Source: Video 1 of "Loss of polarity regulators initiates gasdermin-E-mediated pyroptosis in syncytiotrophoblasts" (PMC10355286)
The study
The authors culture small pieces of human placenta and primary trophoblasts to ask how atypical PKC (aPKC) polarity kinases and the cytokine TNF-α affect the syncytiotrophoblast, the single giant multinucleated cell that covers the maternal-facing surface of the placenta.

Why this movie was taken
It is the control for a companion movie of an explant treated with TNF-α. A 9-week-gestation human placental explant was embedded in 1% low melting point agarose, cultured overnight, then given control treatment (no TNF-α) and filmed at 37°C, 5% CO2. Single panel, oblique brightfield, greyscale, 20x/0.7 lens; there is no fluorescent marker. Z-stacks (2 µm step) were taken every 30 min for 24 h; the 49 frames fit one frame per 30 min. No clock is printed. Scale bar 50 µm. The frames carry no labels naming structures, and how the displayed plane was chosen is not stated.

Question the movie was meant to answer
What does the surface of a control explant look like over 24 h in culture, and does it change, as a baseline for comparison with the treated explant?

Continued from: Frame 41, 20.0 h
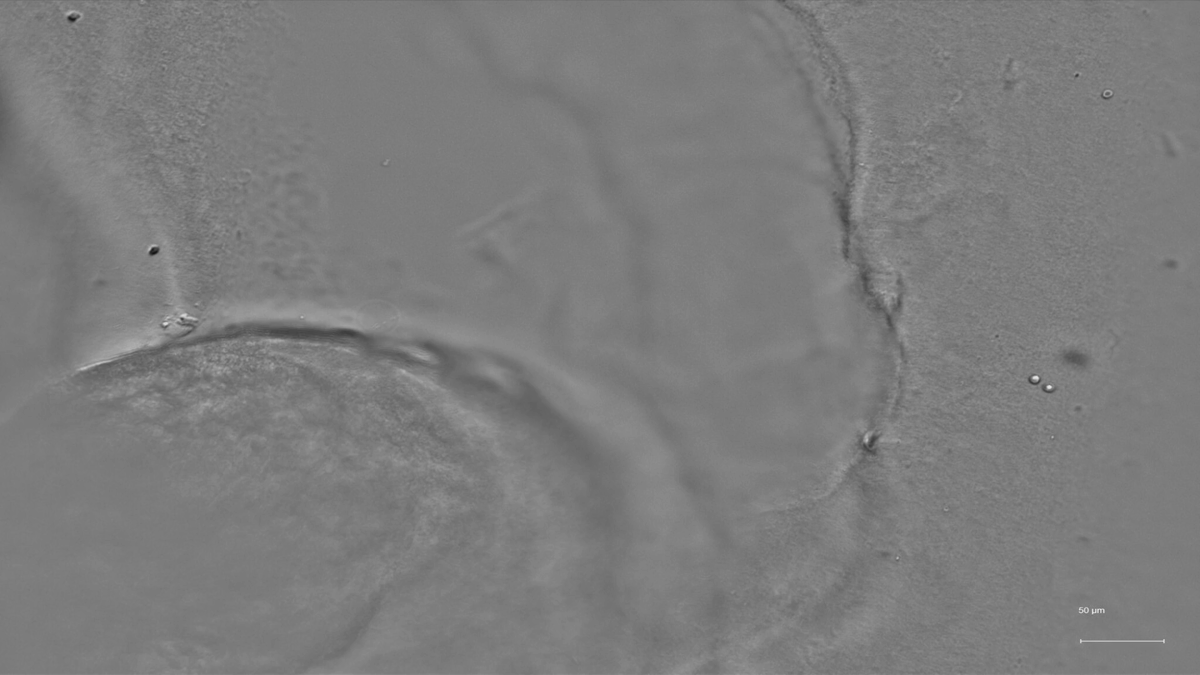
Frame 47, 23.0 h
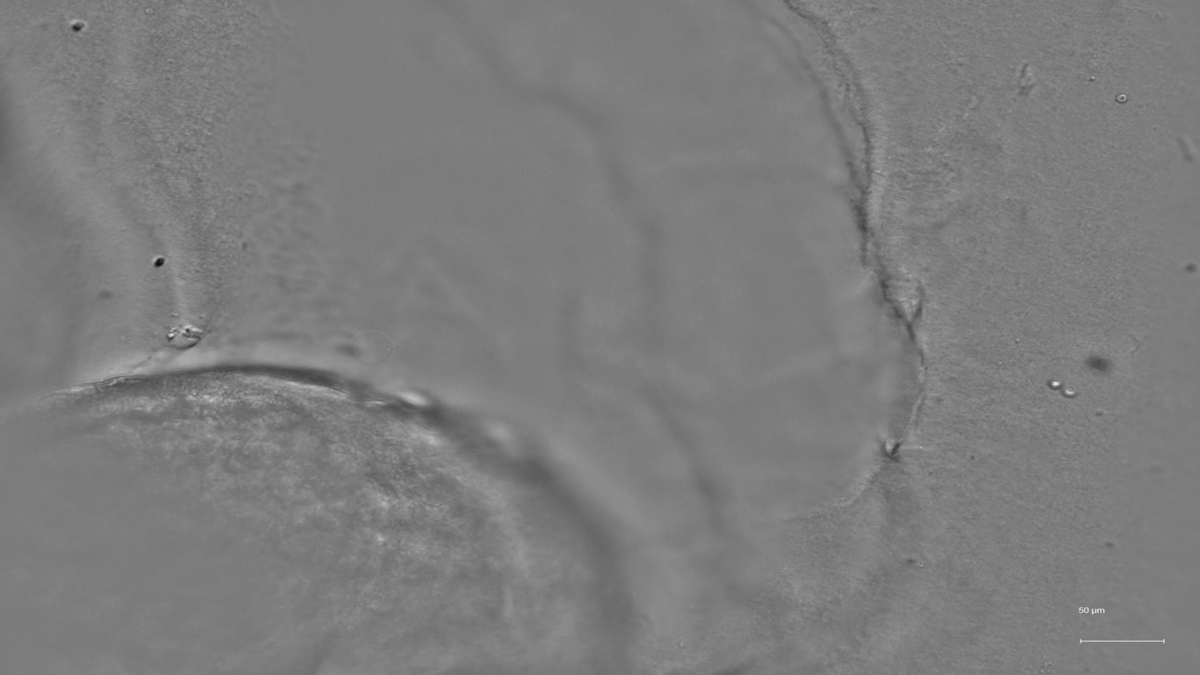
The villus keeps drawing away from its surroundings, fastest in the first hour and more slowly afterwards, while its surface stays continuous where the edge is in focus. Over three hours the shoulder retreats about 27 µm, against roughly 9 µm for the debris that was beside it and 12 µm for the paired particles, opening a pale space beside the debris. The gradual slowing suits tilting or sinking in the gel, though some tissue shortening remains possible.

The thin-walled loop does not keep pace. From 21.0 h it and a dark spot next to it lag the syncytiotrophoblast's retreating edge, while the loop stays 20–25 µm wide. This weakens my 20.0 h reading of a bleb travelling with the surface; a detached or loosely tethered vesicle is now more plausible, but its release was not seen.

The two bright patches persist without joining, again arguing against spreading separation. Mottled granules sharpen inside the villus, mostly after 22.0 h, probably trophoblast or stroma entering focus; vacuolation is not shown. I see no rupture or peeling.

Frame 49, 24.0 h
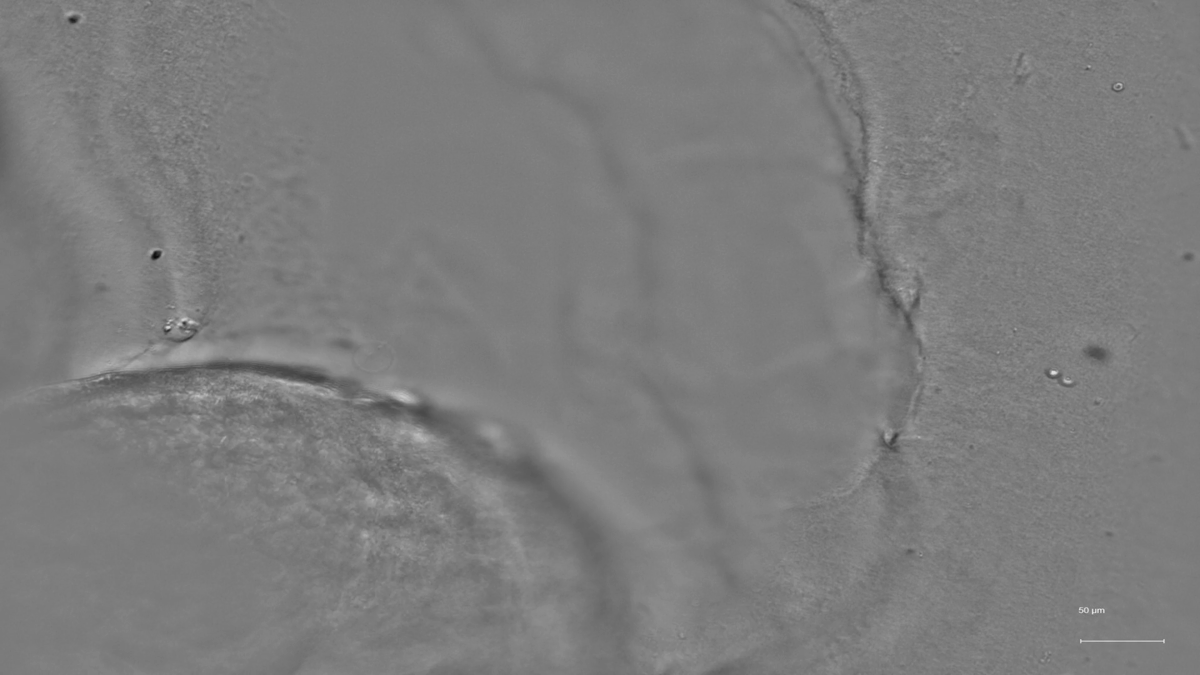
The villus is still drawing back at the end of the recording, but only slowly, and its covering looks continuous wherever the edge is in focus. The shoulder slides about 7–8 µm, mostly sideways, while the debris moves about 5 µm, mostly away from the tissue, so the pale gap widens by only about 3 µm. The blurred far flank and bright patches likewise shift several micrometres further sideways than the debris, which suits slow residual tilting, though some shortening remains possible.

The thin-walled loop, still about 20–25 µm wide, moves roughly 6 µm toward the syncytiotrophoblast while the dark spot beside it travels the other way with the gel. The two are therefore probably not joined, and a vesicle loose in the gap fits better than a bleb, but the loop is faint and its origin unseen.

The bright patches do not spread, and I see no rupture or peeling. Over 24 h, this control explant moves considerably without visible surface breakdown, a baseline limited by focus: microvilli, polarity and cell viability cannot be judged here.

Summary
A first-trimester villus is covered by the syncytiotrophoblast, one continuous cell whose microvillous membrane and cortical actin form the exchange surface and barrier; from other work, fusing cytotrophoblasts renew it (PMC12045602). In this control villus, that covering stays continuous wherever its edge is in focus for 24 h, while the explant moves considerably.

From 0 to 13 h the villus shares the gel's drift and probably also leans. A rounded body stays attached to its shoulder, then blurs after about 14 h, with a faint halo to 16 h. A low granular bulge, traceable from about 2 h, stays 25–30 µm long and shows a cleft, suggesting a fold; a second arch shows from about 5 h. From 14.5 h this relief slips out of focus rather than flattening, and a neighbouring bump packed with 1–2 µm droplets is sharp around 15 h. The tip then draws back beyond the gel's movement, most clearly between 15 and 17 h, and the shoulder keeps receding, slowing to about 3 µm per hour relative to the debris by 24 h. Tilting or sinking explains this best, but tissue shortening is not excluded.

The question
The movie answers partly. The control surface is a smooth, continuous outline with minor relief, and I saw no rupture, peeling or progressive blebbing, only a few isolated thin-walled loops. In the TNF-α companion movie, by contrast, a large cluster of rounded vesicles lies along the villus flank by 21–24 h, although that explant also loses focus. The control does change in appearance: folds sharpen between 7 and 12 h and blur from 14.5 h, the arch lingering as a defocused patch to about 16 h, and the view at 24 h is largely of granular tissue below a blurred edge. Much of this probably comes from movement and focus. The frames at 0, 7 and 12 h are the best evidence for an intact surface; those at 16 and 24 h are weaker. Microvilli, polarity and viability cannot be judged, and this is one explant.

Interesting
1. The villus recedes more than its gel, mainly after 14.5 h. A particle beside it sharpens from 15 to 18 h while landmarks across the field hold focus, so this side is probably tilting or sinking. Stromal myofibroblast contraction or fluid loss could contribute; confidence is moderate. Three-dimensional tracking with gel beads, with and without a myosin inhibitor such as blebbistatin, would separate these.

2. The syncytiotrophoblast's folds persist for hours, and one bump holds many small droplets. I am fairly confident these are real structures that turn in and out of view; whether the droplets are lipid, vesicles or early vacuoles is unknown. Membrane, lipid and actin labels in full z-stacks, followed by electron microscopy, would test this.

3. Thin-walled loops lie just outside the surface: one of 10–15 µm on the arch from 7.5 to about 14 h, and one of 20–25 µm, probably the same vesicle, at 16.5 h and from 18.5 h to the end. Normal first-trimester placentas do shed trophoblastic debris (PMC4965770), but no release was seen here. They, and the rounded body, could be shed vesicles, an adherent dying cell or a sprout; confidence is low. Nuclear, membrane and annexin V labels with faster imaging would distinguish them.

